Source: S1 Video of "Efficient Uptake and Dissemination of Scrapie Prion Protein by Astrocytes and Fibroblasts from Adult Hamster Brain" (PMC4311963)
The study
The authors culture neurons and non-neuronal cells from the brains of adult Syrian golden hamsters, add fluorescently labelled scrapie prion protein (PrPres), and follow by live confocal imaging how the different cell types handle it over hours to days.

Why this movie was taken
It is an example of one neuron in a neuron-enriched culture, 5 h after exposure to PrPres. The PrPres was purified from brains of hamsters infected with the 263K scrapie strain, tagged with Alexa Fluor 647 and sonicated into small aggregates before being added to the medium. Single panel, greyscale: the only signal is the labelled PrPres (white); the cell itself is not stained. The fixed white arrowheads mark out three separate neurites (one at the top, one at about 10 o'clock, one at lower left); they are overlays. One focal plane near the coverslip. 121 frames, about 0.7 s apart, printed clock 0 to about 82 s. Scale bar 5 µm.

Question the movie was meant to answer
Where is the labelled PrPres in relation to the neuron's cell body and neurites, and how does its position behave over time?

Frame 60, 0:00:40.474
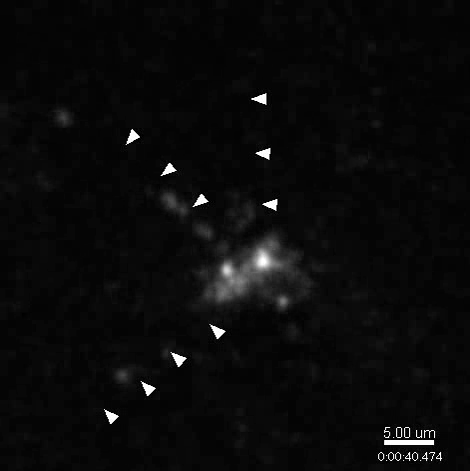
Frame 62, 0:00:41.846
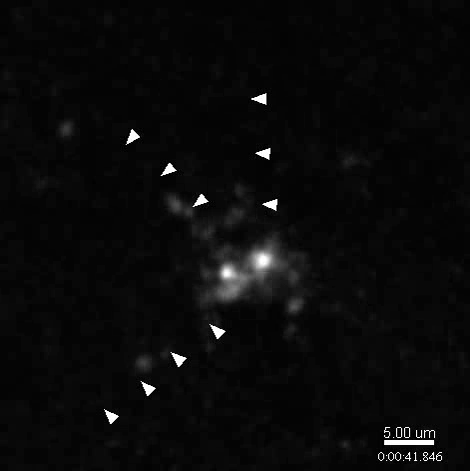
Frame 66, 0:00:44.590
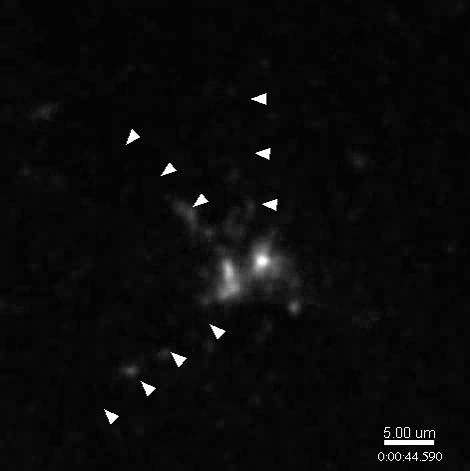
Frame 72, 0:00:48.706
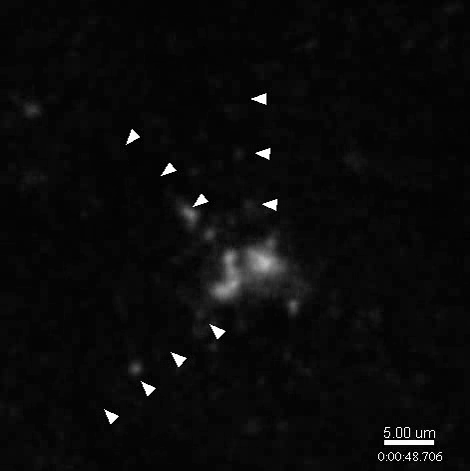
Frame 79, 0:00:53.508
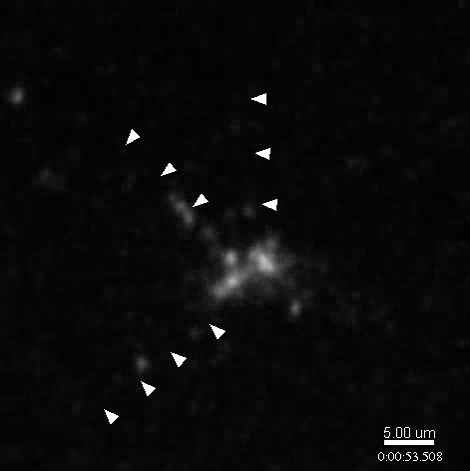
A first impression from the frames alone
Inbound cargo later stalls at almost the same place where it had turned back. The frames show this cargo moving quickly toward the soma until about 42.5 s and then backing about 2 µm outward. It creeps in again over tens of seconds and settles, by eye within roughly half a micrometre of its earlier turning point. It stays there for about the last 20 s and never clearly passes that point. The small outbound punctum blamed for the reversal had left by about 48 s, so a lasting local feature fits better than a one-off encounter. Inference: the feature could be a microtubule end or polarity switch, a branch point, a parked mitochondrion, or a tether. This matters because a local checkpoint, more than motor speed, could decide whether neuritic PrPres reaches the soma.

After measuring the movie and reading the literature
Prion cargo creeps back toward its turning point
One labelled prion particle moving toward a nerve cell body backed up two micrometres and then crept slowly back almost to where it had turned, which fits ordinary stop-and-go transport and does not by itself show a fixed checkpoint.

What speaks against a checkpoint comes first. This is one cargo in one neurite, its second approach was still under way or had only just ended when the film stopped, and the tests that matter (more cargoes at the same site, labelled microtubules, actin or mitochondria) cannot be run here.

The lower-left neurite carries one bright PrPres particle that can be fitted in every frame. It moves toward the soma as a staircase of dwells and runs. The last run ends at 42.5 s; the particle then backs outward 2.14 µm in about 2 s, with falling speed, and edges inward again. Drift is at most 0.04 µm, so the reversal and slow return are real.

The "stall at the same place" is weaker. The particle crept at 127 nm/s, lay flat for about 14 s at 1.05 µm short of the turn, then crept again. Over the last 20 s it averaged 0.67 µm short and was still creeping at 46 nm/s; only over the last 10 s was the mean within half a micrometre (0.44 µm). It never passed the turn, although that point rests on one frame.

Is a local feature needed? Earlier pauses shuffled without drift end this close in only 5-6% of runs. Allowing the measured creep raises this to about a third, and 65% of such runs never pass the turn. Creep alone is therefore enough, though what drives it is unknown. A small outbound punctum did stop 1.6 µm soma-ward of the turn and go back toward the soma, which favours a feature between them. Faint puncta had earlier rested 1-1.8 µm outward, near where the cargo later dwelt, which favours a different place. Whether other traffic crossed the gap cannot be decided, because faint moving puncta are close to background.

Comparison helps. The same cargo had turned back at frame 5 and later passed that point. In S4 one inbound cargo turned back near two parked puncta, by 1.07 and 0.82 µm, and passed both places. So 3 of 4 scored turning points were passed; only the reported one was not, within the time filmed. S6 was inspected by eye only.

The paper uses S1 to illustrate movement and does not track it. Lysosomes stalling at actin patches, vesicle pauses at microtubule ends and reversals from motors alone are known. I judge this one instance of ordinary stop-and-go transport (0.65, inferred); a local obstacle remains possible and untested.

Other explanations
1. Local obstacle or tether just soma-ward of the apex (microtubule end, actin patch, mitochondrion, branch). For: an inbound cargo and an outbound punctum turned back 1.6 µm apart within about 3 s; the cargo never passed. Against: 2 particles, 1 approach each (the cargo's slow second approach was still under way); the final approach is within the drift-allowed null; S4 sites were passable (2 of 2). Absence of crossing traffic is not evidence: the moving punctum gives 17-30 grey levels, background in the gap reaches 17.4 (95th percentile) and 24.8 (maximum), and the cargo's own halo may add to that late in the film. 0.17.
2. Trap OUTWARD of the apex, at 8.4-9.2 µm, where faint puncta had rested and the cargo dwelt after backing up. For: a check. Against: the cargo ran straight through at frames 60-62 and later crept beyond; the second faint signal is marginal. 0.08.
3. One-off encounter with the outbound punctum. For: nearly simultaneous turning. Against: centres stayed about 1.6 µm apart, the punctum was already parked at frame 59-60, and after it left (frames 67-71) the cargo did not run in. Unlabelled contact is not excluded. 0.07.
4. Artefact (drift, swap of particle, focus). Against: bright continuous track, drift at most 0.04 µm; defocus affects mainly the last 7 s. 0.03.

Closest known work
NEAREST: PMC6669925 (opened): dendritic lysosomes stall at F-actin patches, through a passive barrier and a myosin Va tether. Same: endolysosomes pausing at local sites in neurites. Differs: the site is imaged, many vesicles, no PrPres; no return-to-apex track in the passages read.
PMC7873188 (opened): C. elegans synaptic-vesicle precursors pause and, in a small fraction, reverse at microtubule ends; about 73% traverse an end. Same: site-linked, passable pauses. Differs: cargo, species, many vesicles per site.
PMC10645962 (opened): label-free cargos meet blocked roads and jams and work around them. Differs: no PrPres; the passages read do not cover neurites.
PMC10662051 (opened): purified dynein and kinesin-3 on vesicles suffice for runs, pauses and reversals. Differs: in vitro.
PMC8694590 (opened): mutant PrP vesicles move, pause and reverse in axons; large aggregates are mainly stationary. Differs: expressed mutant PrP, population measures.
PMC4311963 is the source (opened).
Left as new: one tracked example of exogenous PrPres cargo reversing and creeping back toward its apex. Searches returned no match; they cover titles and abstracts only.

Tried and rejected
Stage drift and repeated frames: rejected. Particle swap: rejected. 'Settles within 0.5 µm for 20 s': rejected. Pause-noise null without drift: 5-6%, so pure jitter from the recoil point is disfavoured; with drift 0.02, 0.037, 0.05, 0.07 µm/s the last-10-s score is 16, 31, 37, 37% and never passing is 84, 65, 49, 22%. Looking for other traffic across the gap in S1: inconclusive, faint puncta are near the noise; frames 6 and 102 exceed 20 grey levels in the gap but a control stretch does so 3 times. S6 crossing count: no track identity, not used. The S4 and S6 kymograph paths were hand drawn and slightly off the neurite; a ±14-px maximum band covered this.

